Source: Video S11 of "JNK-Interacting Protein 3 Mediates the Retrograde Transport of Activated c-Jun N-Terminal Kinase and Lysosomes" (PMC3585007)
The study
The authors film fluorescently tagged cargos and motor-associated proteins in posterior lateral line (pLL) sensory axons of intact, anaesthetised zebrafish embryos and larvae, comparing wildtype fish with jip3 mutants, to test what the scaffold protein Jip3 does in transport along axons.

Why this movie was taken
It is the wildtype example of two-marker imaging. A 3 dpf larva expresses Lamp1-EGFP (lysosome marker) and mTangerine-DLIC (dynein light intermediate chain, a dynein accessory protein) in a pLL axon, from injected DNA with a neuron-specific promoter. The two channels were imaged sequentially on a confocal microscope. Three stacked panels show the same field: merge (top; by appearance Lamp1 green, DLIC red), Lamp1 (middle), DLIC (bottom). Coloured arrows were added by the authors. Printed clock in seconds, 0 to about 147 s; the methods give 2-3 frames per second. Some frames in the file are repeats. Scale bar 10 µm. Anterograde means towards the axon terminals, retrograde towards the cell body; in other videos of this paper anterograde is left to right, but this is not stated for this one.

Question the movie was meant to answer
How do Lamp1-labelled and DLIC-labelled particles move along the axon, and to what extent, if at all, do they move together?

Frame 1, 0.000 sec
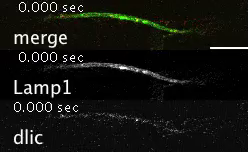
A stretch of one pLL sensory axon, roughly 40 µm long, lies in the focal plane of a living larva, fading at both ends probably because it leaves that plane. From other work, axonal microtubules point their plus ends toward the terminals, so kinesins carry cargo outward and dynein carries it back to the cell body. Lysosomes and late endosomes, whose membranes hold Lamp1, return this way for degradation and recycling. DLIC is the dynein subunit that helps couple the motor to cargo adaptors, and dynein itself must first be delivered outward, in cultured neurons by kinesin-1 (PMC4893161), so a DLIC particle could be a working motor or a passenger. The paper asks whether Jip3 links lysosomes to dynein; this wildtype axon shows the normal relationship.

At the start, Lamp1 fills the axon diffusely, with a few brighter accumulations mid-segment, probably single or clustered lysosomes. DLIC is faint and grainy over most of the axon, as expected if much of it is spread through the axoplasm, but two spots stand out at about twice that level. One sits between the two brightest Lamp1 accumulations, over moderate Lamp1; the other lies near one end of the visible axon with only weak Lamp1. In so thin an axon such overlap can be chance, and a still frame shows no direction; only shared movement would argue that the markers travel together.

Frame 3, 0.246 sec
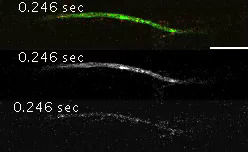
The axon shows no clear transport over this quarter second. From other work, fast axonal cargo moves at roughly 1 µm/s, so even a running lysosome would advance only a few tenths of a micrometre, close to the blur of one spot. The brightest Lamp1 accumulation holds its place, consistent with a paused or docked lysosome or cluster, though this interval is too short to tell that from slow movement. Lamp1 looks brighter near the bend in the axon and more broken up in the second accumulation, but one frame cannot separate moving organelles from noise or a slight focus shift.

The DLIC spot between the two Lamp1 accumulations dims by about a third but stays in the same place and above the grain, and the DLIC spot near the end of the axon is unchanged. Both therefore look like real local concentrations of dynein, with signal low enough to flicker from frame to frame. Neither marker yet shows a direction, and no joint movement is visible.

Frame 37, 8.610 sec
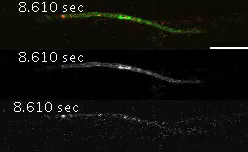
Over these eight seconds lysosomes start to move along the axon while its brightest particles of both markers stay parked. The brightest Lamp1 accumulation keeps its mid-segment position, although a lysosome running at about 1 µm/s would have covered most of 8 µm, which supports a paused or docked organelle or cluster. The DLIC spot near one end of the visible axon also holds still, over only weak Lamp1. This dynein may be inactive, be awaiting cargo, or be bound to an organelle with little labelled Lamp1. The other DLIC spot, beyond the accumulation, stays matched to a small Lamp1 spot and barely moves.

The Lamp1 spot near the bend waits until about 4 s, then runs some 6 µm toward mid-segment at 1.2-1.8 µm/s with no distinct DLIC, so it is motor-driven transport with little detectable tagged dynein. The second Lamp1 accumulation drifts about 4 µm the same way and closes on the brightest one. In the opposite direction, a faint particle leaves the side of the DLIC spot at about 4 s and covers roughly 7 µm at about 1.5 µm/s, with Lamp1 matched from about 6 s. That is a first, weak case of joint movement.

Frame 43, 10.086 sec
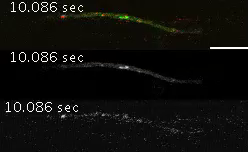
A faint particle carrying both markers keeps running, while the axon's brightest particles stay almost in place. A weak DLIC spot between the DLIC concentration near one end of the axon and the brightest Lamp1 accumulation advances about 1.5 µm toward the accumulation, at roughly 1 µm/s. A faint Lamp1 spot moves with it, continuing its earlier run, so this is probably a lysosome or late endosome with dynein aboard. Both signals are close to the grain, so the match rests on the whole run rather than on any single frame.

The DLIC concentration near the end of the axon holds its place, a stable local pool of dynein with only weak Lamp1. The DLIC spot beyond the accumulation still overlaps a small Lamp1 spot and hardly moves. From the other side, the Lamp1 organelle that left the bend and the former second accumulation both close on the brightest one. Lamp1 dims along the whole axon at once, which reflects imaging, not loss from lysosomes. With the cell body's direction unstated, none of these runs can be called retrograde.

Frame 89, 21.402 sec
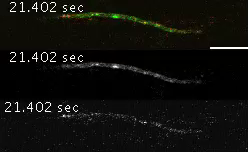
Lysosomes meet at the axon's brightest Lamp1 accumulation and then part in both directions. The former second accumulation merges with it from one side, and the faint particle with both markers arrives from the other at about 12 s, so the accumulation tightens and brightens by about 13.5 s. From about 15 s it resolves again. The clearest departing Lamp1 organelle heads toward the persistent DLIC pool and lies about 5 µm from the accumulation by 21.4 s, at 0.6-1 µm/s; a fainter one probably runs ahead of it. Since organelles had just arrived from the opposite side, passing a slower lysosome is likelier than fission. DLIC over the clear runner stays near the grain, so it may carry too little tagged dynein to detect, or use another motor.

Away from the pool, a faint particle with both markers leaves the accumulation at about 15 s and covers some 9 µm at about 2 µm/s, probably the particle that arrived at 12 s. The larger organelle shifts about 2 µm toward the pool while the pool stays put, perhaps with its motors weakly engaged. On its other side, the slow spot positive for both markers creeps about 1.5 µm away from the pool. Both kinds of shared particle move the same way, but which direction is retrograde remains unknown.

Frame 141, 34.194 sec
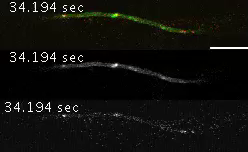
The axon now gives clear evidence of shared transport. A particle positive for both Lamp1 and DLIC appears about 2 µm from the DLIC pool at 22 s and runs about 11 µm to the lysosome accumulation by 34.2 s. It starts at about 1.3 µm/s and slows to 0.8, and the markers stay matched throughout, which chance overlap cannot explain. A lysosome or late endosome therefore probably carries dynein. It overlaps the accumulation at the end, though stalling, docking and passing cannot yet be separated.

The earlier Lamp1 runner, still without distinct DLIC, pauses for a few seconds, meets the shared particle at about 26 s and continues the other way, reaching the pool by about 33 s, so traffic is bidirectional. If the dynein on the shared particle is driving, its direction is retrograde and the runner may be kinesin-driven; but a kinesin could also carry dynein as passenger.

The accumulation barely shifts. Lamp1 at the DLIC pool strengthens from about 24-28 s, before the runner arrives, so the pool is probably itself a lysosome or cluster. Farther out, the slow shared spot creeps another 4-5 µm away from the pool.

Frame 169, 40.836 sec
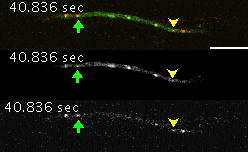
Lysosomes carrying DLIC now travel both ways along the axon, so the presence of dynein alone does not reveal which direction is retrograde. The first shared particle passes the lysosome accumulation: that signal splits by about 36 s, and a spot with both markers moves on, slowing from 0.8 to about 0.3 µm/s.

Beyond the bend, another shared particle runs about 7 µm the opposite way at about 1.2 µm/s, then slows sharply after 39 s. At about 37 s it crosses the slow shared spot that has been creeping away from the pool since the start; a swap of identity is possible, but each keeps its own speed through the crossing. A DLIC particle with little Lamp1 follows toward the pool, suggesting dynein also rides other cargo or moves as cargo itself.

The DLIC pool brightens in both markers at 39 s, then a shared particle (arrow) emerges and moves about 3 µm toward the accumulation at nearly 2 µm/s. A weak DLIC spot had closed on the pool from its outer side over the preceding 3 s at 1.2-1.6 µm/s, so the pool was probably crossed by a through-going cargo rather than being its source. Opposing motors probably share these lysosomes, with dynein idle on one set of runs.

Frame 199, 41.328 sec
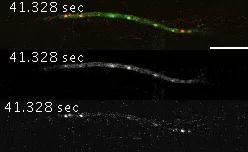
The shared lysosome that left the DLIC pool keeps running toward the accumulation. Its Lamp1 and DLIC spots advance together by about 0.8 µm in half a second, roughly 1.6 µm/s. That is close to its earlier speed, so its motors are probably still fully engaged. The pool stays in place and remains bright, which suggests that this particle did not empty it. A second DLIC spot now appears about 1 µm from the pool on the same side, with no distinct Lamp1 spot. It may be another departure, but a single appearance shows no direction.

Near the other end, the shared particle that slowed after 39 s is essentially stopped. Its Lamp1 spot persists while its DLIC weakens toward the grain, which is too brief a change to show that dynein has left. The DLIC-rich particle behind it barely moves, and a fainter DLIC spot appears farther back over weak Lamp1. The larger lysosomes mid-segment stay parked, so neighbouring cargos run and pause independently, probably through regulation of the motors on each organelle.

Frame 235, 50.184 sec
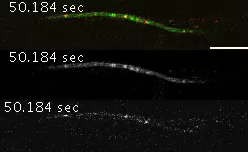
Two DLIC-bearing cargos now make long runs toward each other, strengthening the case that dynein rides in both directions. The shared lysosome that crossed the DLIC pool covers about 11 µm. It averages about 1.5 µm/s up to the first mid-segment lysosome, which it meets at about 46-47 s and passes without capture. The lysosome it passed barely shifts, and the pool keeps both markers. The extra DLIC spot beside the pool is lost, leaving no evidence of a second departure. The first shared particle, ahead, has almost stopped, creeping at under 0.2 µm/s, and its DLIC weakens while its Lamp1 stays bright.

From the far side, the DLIC-rich particle resumes and runs about 9-10 µm, hesitating near 46-47 s. Lamp1 matches it at several steps, so it is probably a lysosome too, despite my earlier "little Lamp1". Close behind it, another Lamp1 organelle runs about 8 µm the same way at 1.6 µm/s with no DLIC above the grain, so similar runs occur with and without detectable dynein. The stalled shared particle ahead also creeps on at 0.7-0.9 µm/s before becoming hard to follow among other lysosomes, so its stop was a pause. Which motor powers each direction remains unresolved.

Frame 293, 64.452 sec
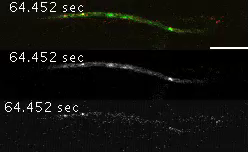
The DLIC-rich lysosome completes the longest run so far, from beyond the bend to near the DLIC pool. It meets the outgoing shared particle mid-segment at about 52 s, slows to 0.7 µm/s until 55.5 s, then moves on at 1.1-1.8 µm/s with Lamp1 matched, and is about 4 µm from the pool by 64.5 s. Identities could swap at the meeting, but one strong shared spot continues on the same course, while only weak DLIC goes on outward.

In the half of the axon away from the pool, two Lamp1 organelles converge. The first, probably the shared particle that passed the accumulation earlier, leaves the mid-segment with only weak DLIC, covers about 9 µm at 0.7-1.5 µm/s, and halts near 59.5 s. The second is dimmer; it stays parked until about 56 s, then creeps toward the first at about 0.4 µm/s. By 64.5 s they cannot be resolved, but overlap, docking and fusion would look alike. Lamp1 brightness does not predict dynein load, since the brightest organelle here carries little DLIC.

Nearer the pool, a Lamp1 organelle with little DLIC also probably drifts into it by about 62 s. The pool keeps its DLIC throughout, consistent with a stable local store rather than one cargo in transit.

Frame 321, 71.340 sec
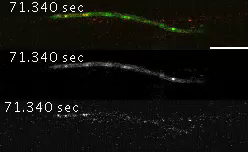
The lysosome carrying DLIC reaches the DLIC pool and goes beyond it. It covers its last 4 µm at about 2 µm/s, both markers advancing together, and overlaps the pool by 66.5 s. A strong DLIC spot then moves out on the other side and settles about 2 µm beyond by 69 s, while the pool keeps its own DLIC and Lamp1. The simplest reading is that the cargo crossed the pool and slowed; exchange with the pool would look the same.

At the far end the two converged lysosomes separate after about 4 s of overlap. A dim Lamp1 spot leaves on the pool side at 67.5 s and moves about 2.5 µm at 0.5 µm/s, while the bright one starts to creep away from the pool. Before they met, the dim organelle had been on the outer side, so the two have changed order. That means they probably passed each other, held up briefly, rather than fused or stayed tethered, although some exchange of membrane cannot be excluded.

A Lamp1 organelle with weak DLIC also leaves the mid-segment lysosomes at about 68 s and runs some 6 µm toward the pool at about 1.7 µm/s. In the current frame it meets a weak DLIC spot coming outward, which makes the elongated shared spot there.

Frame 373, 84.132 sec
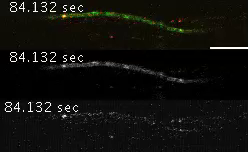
The bright lysosome at the far end creeps steadily away from the DLIC pool, having passed its neighbour. It advances about 2 µm in 12.8 s, or 0.15-0.2 µm/s, with weak DLIC along most of the way, while the dim Lamp1 organelle behind it stays parked, so tissue drift is unlikely. Such slow, even movement probably reflects weakly engaged or opposing motors, or tethering.

At the pool, Lamp1 persists and DLIC flickers but mostly stays above the axon's grain, so dynein remains on this parked lysosome or cluster. The brighter DLIC at 84.1 s, matched to Lamp1, is an arrival: a DLIC spot approaches from the pool's outer side from about 82 s at 1.1 µm/s and overlaps it. The cargo that had gone beyond the pool moves farther out by about 79 s. The shared spot beside the pool runs inward and reaches it by about 75 s.

Some DLIC particles move in a faint second process that crosses this axon mid-segment. One runs outward there at about 1.5 µm/s from 72 s, and others come the opposite way, so spots outside or crossing the axon can be real dynein cargo belonging to another labelled fibre.

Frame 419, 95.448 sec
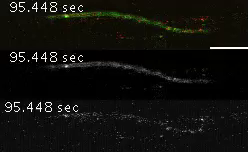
A lysosome with DLIC crosses the parked pool and makes a long run outward, while Lamp1 from the other side arrives there. The outgoing shared particle is about 3.5 µm from the pool by 86.1 s and 8 µm by 88.1 s, near 2 µm/s, and it keeps about 1.7 µm/s across mid-segment until 95 s, some 20 µm in all. A second Lamp1 organelle, with little DLIC, leaves the mid-segment lysosomes at about 82-84 s and closes on the pool at 1.2-1.7 µm/s; by 90 s only one, brighter Lamp1 spot remains, which suggests docking, though fusion is not shown. The pool's DLIC returns to its lower, flickering level while Lamp1 stays bright, so the DLIC peak at 84.1 s was mostly the through-going cargo.

Near the far end, the bright lysosome speeds up slightly to about 0.4 µm/s and by 95 s has neared the end of the visible axon. A strong DLIC particle comes the opposite way past it at about 90-91 s, accelerating from about 0.5 to 1.5 µm/s. Lamp1 is weak on it at first but matched by 94 s, so it is probably another lysosome or late endosome. Organelles carrying much and little dynein thus share the same stretch of axon at once.

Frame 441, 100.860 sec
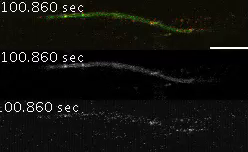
The strong DLIC particle beyond the bend keeps running toward the pool and then slows to a creep. It covers about 4 µm: fastest in the first second, then roughly 0.7 µm/s, and about 0.4 µm/s after 97.9 s. Lamp1 stays matched as it creeps, so it is probably a lysosome or late endosome. It slows as it reaches the dim Lamp1 organelle that has been parked there, so being held up by a slower lysosome is a likely cause. Since DLIC stays strong as it slows, losing dynein is an unlikely one; opposing motors or weaker motor engagement also remain possible.

The parked pool holds its Lamp1 and again shows clear DLIC from 96.9 to 98.9 s. Its DLIC rises and falls from frame to frame, which at this signal level need not mean exchange. A separate Lamp1 organelle with little DLIC is moving toward the pool from the mid-segment at about 0.6 µm/s, and stands about 4.5 µm away at the end. Its approach is gradual over the whole interval, so it is an arrival, not a departure from the pool.

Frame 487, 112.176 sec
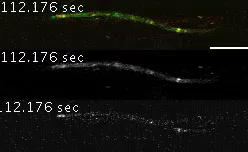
The strong DLIC lysosome that had slowed beyond the bend breaks free and runs to within about 8 µm of the DLIC pool. It leaves the parked Lamp1 organelle at 101 s at about 2 µm/s, slows to 0.6 mid-segment at 107-109 s, and resumes at 1.3 µm/s, with Lamp1 matched along most of the way. The Lamp1 organelle it leaves behind stays put, so the stall was a temporary hold-up.

In the other direction, DLIC closes on the pool from its outer side from about 101.5 s. After 104 s two spots with both markers leave on the mid-segment side, about 1-2 µm apart, and reach roughly 5 µm from the pool by 108.5 s at 1-1.6 µm/s. A second strong DLIC spot approaches from outside after 109.5 s, giving the two DLIC spots about 1 µm apart at the end. The pool itself keeps Lamp1 throughout, and the Lamp1 organelle that was drifting in becomes inseparable from the pool by about 106-108 s, which fits docking or overlap.

Near the far end, another lysosome carrying DLIC holds nearly still from 103 to 105 s, then shifts about 2 µm toward the pool by 110 s and pauses; a second DLIC spot trails it.

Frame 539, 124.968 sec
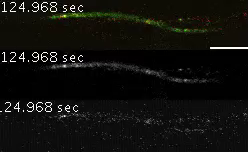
Two shared lysosomes pass each other beside the pool, so dynein is seen aboard both directions at once. The cargo that came in from the pool's outer side crosses the pool by about 113.5 s, with its DLIC matched to Lamp1, and continues outward at 1.7-2.1 µm/s to mid-segment, about 23 µm from the pool, by 125 s. The strong DLIC lysosome from beyond the bend comes the other way at 1.3-1.5 µm/s. They meet about 4 µm from the pool at 115 s, and the inbound one reaches the pool by about 117 s, which accounts for the paired DLIC spots there. Both keep their speed through the meeting, so opposing cargos can pass without capture.

The pool's Lamp1 then tightens and holds still, matched to DLIC at the end, consistent with a lysosome or cluster parked there despite traffic.

From the far end, another shared spot covers 7-8 µm toward the pool after 117 s, slowing from about 1.7 to 0.6 µm/s. It and the outgoing cargo come together mid-segment at about 125 s, over a Lamp1 organelle already parked there, and make the clearest shared spot. A fainter shared spot runs about 10 µm outward from mid-segment at 113-120 s.

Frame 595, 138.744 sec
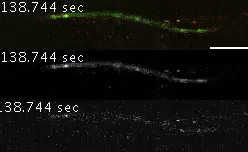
Lysosomes carrying dynein run in opposite directions in two neighbouring fibres. In the main axon, the DLIC-rich cargo that came out from the pool pauses mid-segment for about 2 s, then from about 127.5 s runs some 10 µm outward at about 2 µm/s, both markers matched, and reaches the far segment by 133 s. Its pause beside other lysosomes was therefore temporary.

In the faint second process alongside the axon beyond the bend, a strong DLIC particle travels about 10 µm toward the pool's end from 129.4 to 138.7 s, at 1.3-1.5 µm/s at first and later about 0.8. Lamp1 is matched from 131.9 s onward, so this is real co-transport, and its slowing is not explained by loss of DLIC. A second, weaker DLIC spot probably follows. Earlier cargos ran along this process on both sides of the place where it crosses the axon, so it is probably a neighbouring labelled axon.

The pool's lysosome barely shifts and keeps both markers, with another Lamp1 spot parked about 3 µm away. The Lamp1 organelle left mid-segment creeps about 4 µm toward the pool at 0.3-0.4 µm/s with weak DLIC.

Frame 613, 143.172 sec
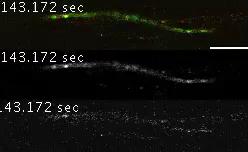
Two dynein-carrying cargos now travel in tandem through the faint neighbouring process, both toward the pool's end. The leader covers about 4 µm, creeping at roughly 0.6 µm/s until 141.7 s and then speeding past 1 µm/s. Lamp1 stays with its DLIC through most of the run, so the earlier slowing was reversible and did not need loss of dynein. It ends near the main axon's bend, where the process and axon start to overlap. Earlier cargos passed straight through this place, which fits a neighbouring axon crossing better than a branch joining.

The follower probably moves about 3 µm at 0.7 µm/s, with little distinct Lamp1. It may carry few tagged Lamp1 molecules or be another cargo.

In the main axon, the pool's lysosome and its Lamp1 neighbour stay parked, the former keeping DLIC, so bound dynein again does not ensure movement. A mid-segment Lamp1 organelle creeps toward the pool at about 0.3 µm/s, slightly faster after 142 s. A shared spot stands out in the far segment, its direction unclear.

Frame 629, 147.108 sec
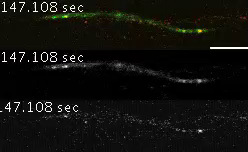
The leading dynein-carrying particle from the faint process now passes the place where that process meets the main axon, and goes on toward the pool's end. It covers roughly 5-6 µm, near 2 µm/s in the first second and mostly about 1 µm/s afterwards. Lamp1 is matched up to about 144 s and weak after that, while DLIC stays clear until 146.6 s. In this overlap the two fibres cannot be separated in single frames. Earlier cargos in the same process continued along a line of their own on the far side of the crossing, so this is more probably a neighbouring axon than a branch delivering cargo into the main one. The follower probably continues behind it, but is poorly resolved.

In the far segment, the shared spot whose direction was unclear creeps about 1 µm toward the pool and slows almost to a stop, while DLIC stays strong and matched to Lamp1. A Lamp1 neighbour with weaker DLIC also shifts about 1 µm. The pool's paired organelles stay parked, so tissue drift is unlikely.

Across the movie, Lamp1 and DLIC often travel together, in both directions, yet shared particles also pause. Dynein association alone therefore sets neither speed nor direction; motor regulation probably does.

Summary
Kinesins and dynein move lysosomes along axonal microtubules, and dynein generally returns them to the cell body. In this wildtype axon, Lamp1 organelles alternated between parking, creeping and running in both directions. The brightest accumulation was crossed by other organelles from about 10 s and crept slightly. A particle positive for both markers left the side of a persistent DLIC spot (the pool) at 22 s and ran about 11 µm by 34 s; probably the same lysosome, later with little DLIC, went on to near the far end by 95 s. Another shared cargo crossed the pool at 39 s and ran outward to mid-segment by 52 s, while a DLIC-rich lysosome came from beyond the bend and reached the pool at 66.5 s. Two lysosomes that met at 64 s exchanged order and parted at 68 s, so they probably passed each other. Further shared cargos ran outward at 84-95, 104-109 and 110-133 s, and inward at 89-117 and 117-126 s. The pool kept both markers throughout, so it is probably a parked lysosome or cluster. A faint neighbouring axon, crossing this one, also carried shared particles after 129 s.

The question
The movie answers partly. Lamp1 and DLIC clearly can move together: matched spots ran for many micrometres at roughly 0.7-2 µm/s, in both directions, with pauses. The best evidence is at 22-34, 41-66, 101-117 and 110-133 s; the stills at 34 and 147 s show only overlap. Co-movement is not universal, because some Lamp1 organelles, such as those at 16-33 and 82-89 s, ran with little detectable DLIC, although faint signal could hide a partner. The channels were imaged sequentially, so small offsets mean little, and the scale bar meets the frame edge, so speeds may be somewhat overestimated. If this axon lies as in the paper's other videos, movement away from the pool is anterograde, but that is not stated. How often the markers share a particle in general, and what Jip3 does, cannot be judged from one axon.

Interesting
1. Lysosomes carrying strong DLIC paused and then resumed, as at 98-101 and 125-127 s, and ran in both directions. Dynein may be held inactive or opposed by kinesin; kinesin-1 can carry dynein outward (PMC4893161), and vesicles with only purified dynein and kinesin already run, pause and reverse (PMC10662051). I am confident of the pausing, not of its cause. Acute dynein or kinesin inhibition, with brighter motor tags, would test it.

2. The pool persisted while cargos crossed it from both sides, and its Lamp1 rose several-fold after 10 s as some inbound Lamp1 organelles seemed to stop there. It may be a local stopping site, perhaps where microtubules end or organelles tether. I am fairly sure that it persists, less so that it gains cargo, since focus could contribute. Photoconverting it, alongside a microtubule plus-end marker, would show turnover and local polarity.

3. The clearest Lamp1 runs with little DLIC all headed toward the pool, whereas most clear outward runs carried DLIC. The number is too small to trust, but such an asymmetry could mean that dynein load differs with direction. Counting shared runs in many axons of known orientation, in wildtype and jip3 mutants, would settle it.

